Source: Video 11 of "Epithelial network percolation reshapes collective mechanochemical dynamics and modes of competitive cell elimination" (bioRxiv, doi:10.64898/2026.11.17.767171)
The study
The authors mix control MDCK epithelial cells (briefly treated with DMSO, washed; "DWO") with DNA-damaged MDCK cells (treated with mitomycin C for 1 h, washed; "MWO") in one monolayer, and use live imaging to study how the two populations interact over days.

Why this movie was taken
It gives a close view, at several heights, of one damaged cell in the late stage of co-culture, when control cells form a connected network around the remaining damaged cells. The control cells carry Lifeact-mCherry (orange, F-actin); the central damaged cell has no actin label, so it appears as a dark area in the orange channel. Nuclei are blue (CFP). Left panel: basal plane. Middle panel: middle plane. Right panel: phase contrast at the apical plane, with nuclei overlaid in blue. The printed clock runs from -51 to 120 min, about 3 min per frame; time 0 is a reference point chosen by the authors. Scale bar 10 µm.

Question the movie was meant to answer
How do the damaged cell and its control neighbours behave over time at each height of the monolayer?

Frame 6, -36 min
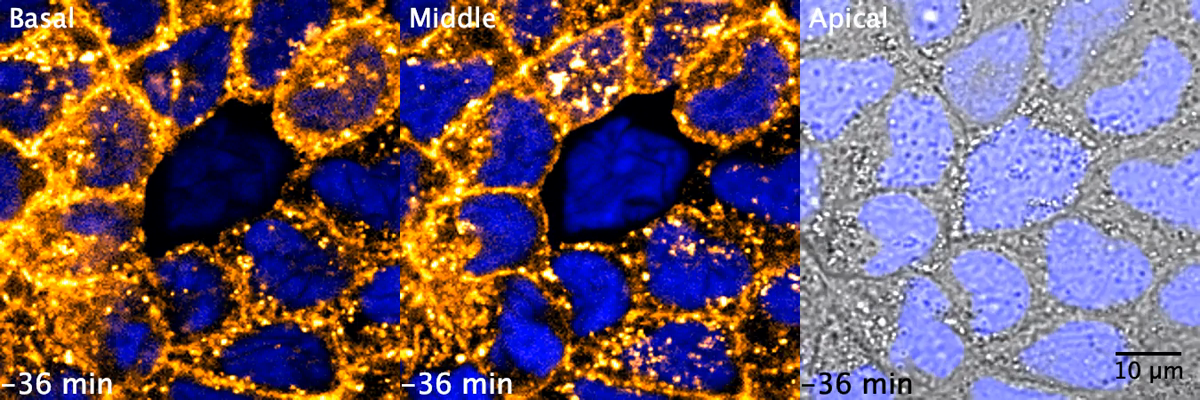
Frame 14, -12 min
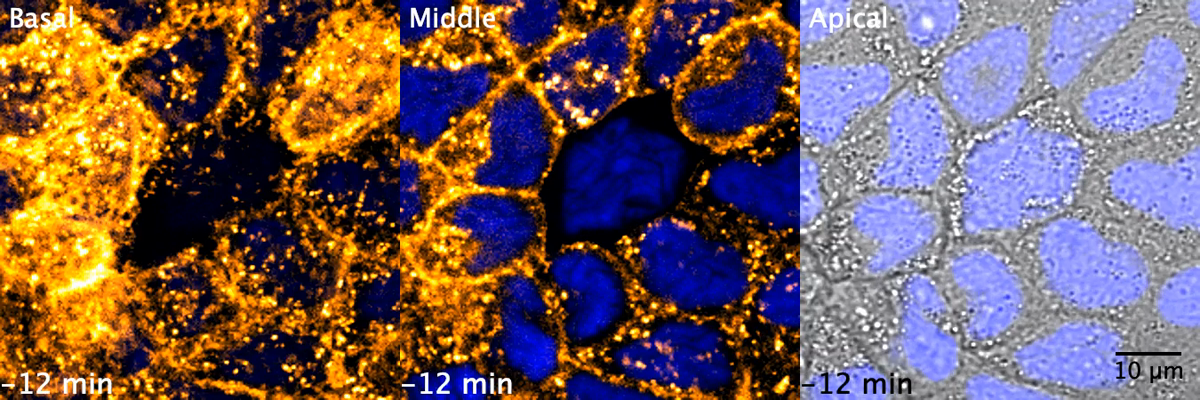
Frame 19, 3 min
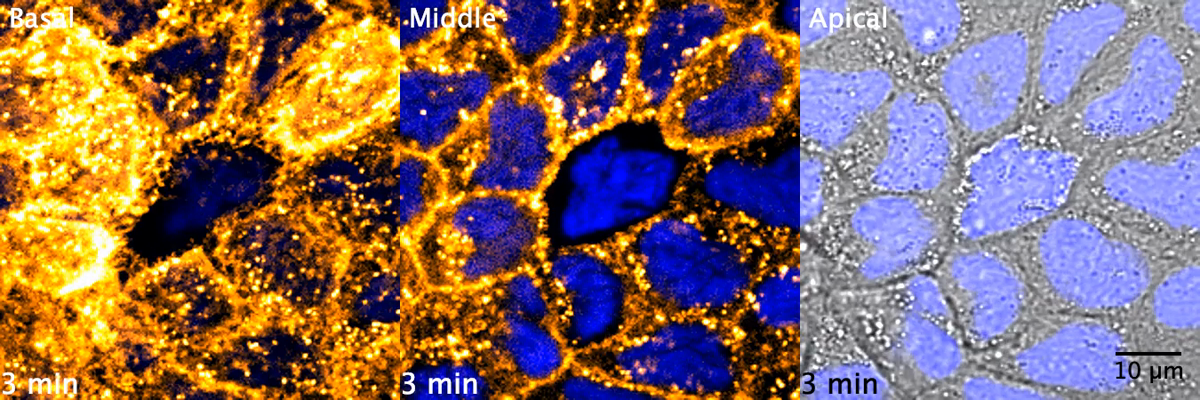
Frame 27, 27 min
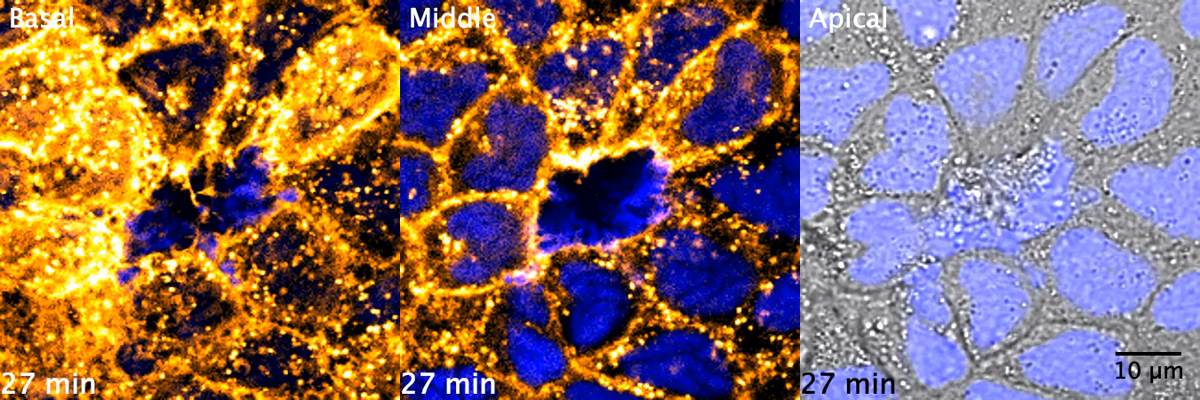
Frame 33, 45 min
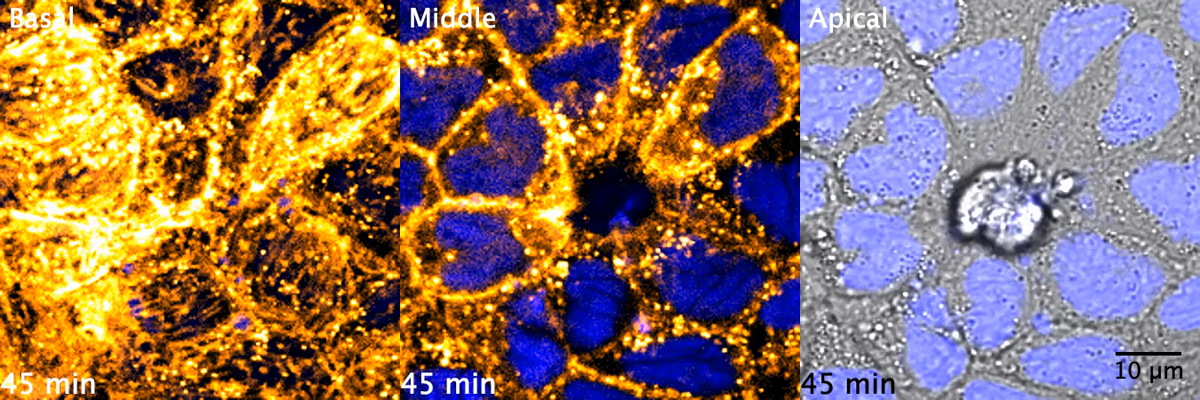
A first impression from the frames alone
Neighbours stretch toward the damaged cell as it shrinks, before blebbing. Seen: the upper-right neighbour is rounded until about 0 min, then becomes a wedge pointing at the damaged cell by 6-12 min, with parallel basal Lifeact streaks. Fine radial lines in phase contrast converge on the dying cell by about 12 min. Blebbing starts only at 15 min. Inference: stretched, aligned neighbours fit pulling by a contracting cell through intact junctions, or active crawling, better than a closing ring or crowding. This argues against simple squeezing as the driver.

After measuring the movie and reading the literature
Dying cell's upper neighbours stretch as it shrinks
In one filmed event, healthy cells on one side of a DNA-damaged epithelial cell are drawn several micrometres inward in the same few minutes that it starts to shrink, and the best-measured one elongates; whether the shrinking cell pulls them, or they crawl or tighten a cable themselves, was not tested.

A damaged cell can leave an epithelium because its neighbours squeeze it, crawl beneath it, or are drawn in as it contracts. The first reader saw upper neighbours stretch toward this cell before blebbing and argued for pulling or crawling over squeezing. No force, myosin or cutting test exists for this movie, so cause is untested. It is one event.

The stretch itself is real. The dying nucleus starts shrinking between -3 and 0 min and loses about a third of its area by 12; blebs appear at 15. Meanwhile the upper-right neighbour's aspect ratio rises from 1.45 to 1.84 and its tip advances about 6 um at nearly constant area. Tissue 17-28 um away on that side moves inward 3.1 um apically and 4.6 um in the middle plane, well above earlier noise; the basal 1.0 um is within noise. The lower-right side does not move inward.

A pull by the contracting cell above the base is my leading reading, at about one half. Several results count against it. Of eight neighbour nuclei tracked, only two clearly move in and back; the lower-left and lower-right ones move away. The return is poor evidence of recoil, since most nuclei then move outward and both upper nuclei later move in again. Onsets coincide within one frame. The paper reports weak contractile machinery and E-cadherin in damaged cells. Crawling is less favoured because the base moves least, but basal data are the weakest, and one kymograph shows the basal edge receding early. A cable in neighbours, where the paper finds active myosin, could also stretch the cells behind it. The claim that stretch argues against squeezing is too strong.

The paper prints frames of this event (Fig. 6C), but the passages searched do not describe the stretch. They claim that basal closure precedes nuclear shrinkage. In this movie the basal plane's brightness halves and recovers before time 0, and the apparent gap area follows it. That order needs drift-corrected stacks.

None of three other movies opened shows a clear repeat. Video 12 has inward motion at rounding, but at least as large far away and during an ERK wave; Videos 8 and 13 are not comparable.

The phenomenon is known in kind: reviews describe hypercontractile apoptotic cells, elongating neighbours and orthogonal junctions lengthening as if pulled, and MDCK extrusion mixes lamellipodia and partial cables. New here are timing and height in one competition event, plus the focus caveat.

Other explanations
Active crawling by neighbours (about 0.25; the authors' model): upper cells end with basal streaks and cover the site. Against: basal tissue moves least, and kymograph edges at upper-right and left stay flat until about 0 at basal and middle planes. But basal data are degraded by focus, and in the upper (75 degree) kymograph the basal edge does recede before 0, which favours crawling unless it is focus.
Purse-string or interface cable in neighbours (about 0.2): bright middle-plane rim at 0-12 min, pMLC in neighbours. A ring can stretch the cells behind it; one-sidedness argues only weakly against it.
Crowding or outside compression (below 0.05): should shorten the neighbour radially, but it lengthens. Outward motion of lower nuclei is unexplained by this or by a symmetric pull.
Focus or drift (below 0.05 for apical/middle): no comparable flow during the larger focus changes before 0, nor in the opposite sector. Serious for basal shape.

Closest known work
Nearest: PMC8789724 (opened; review). Apoptotic cells become hypercontractile; junctions between neighbours, orthogonal to the dying cell, elongate during extrusion 'as might be expected if they were being pulled', though tension measured there falls. Same: neighbours stretch toward a shrinking dying cell. Left as new: plane-by-plane timing in one DNA-damage competition event.
PMC7349681 (opened; review): neighbours elongate and extend lamellipodia beneath apoptotic cells; hypercontractility as trigger. Same geometry, no timing in this system.
PMC7810754 (opened): MDCK apoptotic extrusion by lamellipodia and discontinuous cables; radial cables on nonadhesive patches recoil when cut. Same cell type; attributes closure to neighbour structures.
Lubkov & Bar-Sagi 2014, Kuipers 2014 and Kocgozlu 2016 are cited in PMC8789724 but were not opened.

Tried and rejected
Structure-tensor test of radial fibres gave only a weak change. Video 12 flow was confounded by tissue-wide motion. Nuclear return as a natural recoil test: downgraded, because other nuclei move outward too and the upper nuclei move in again. Basal closure as a clear leader: not supported, because of focus drift. A check returned no output and is not used. Tracks for the dying cell and left nucleus are invalid where masks merge from 18 min and were discarded.

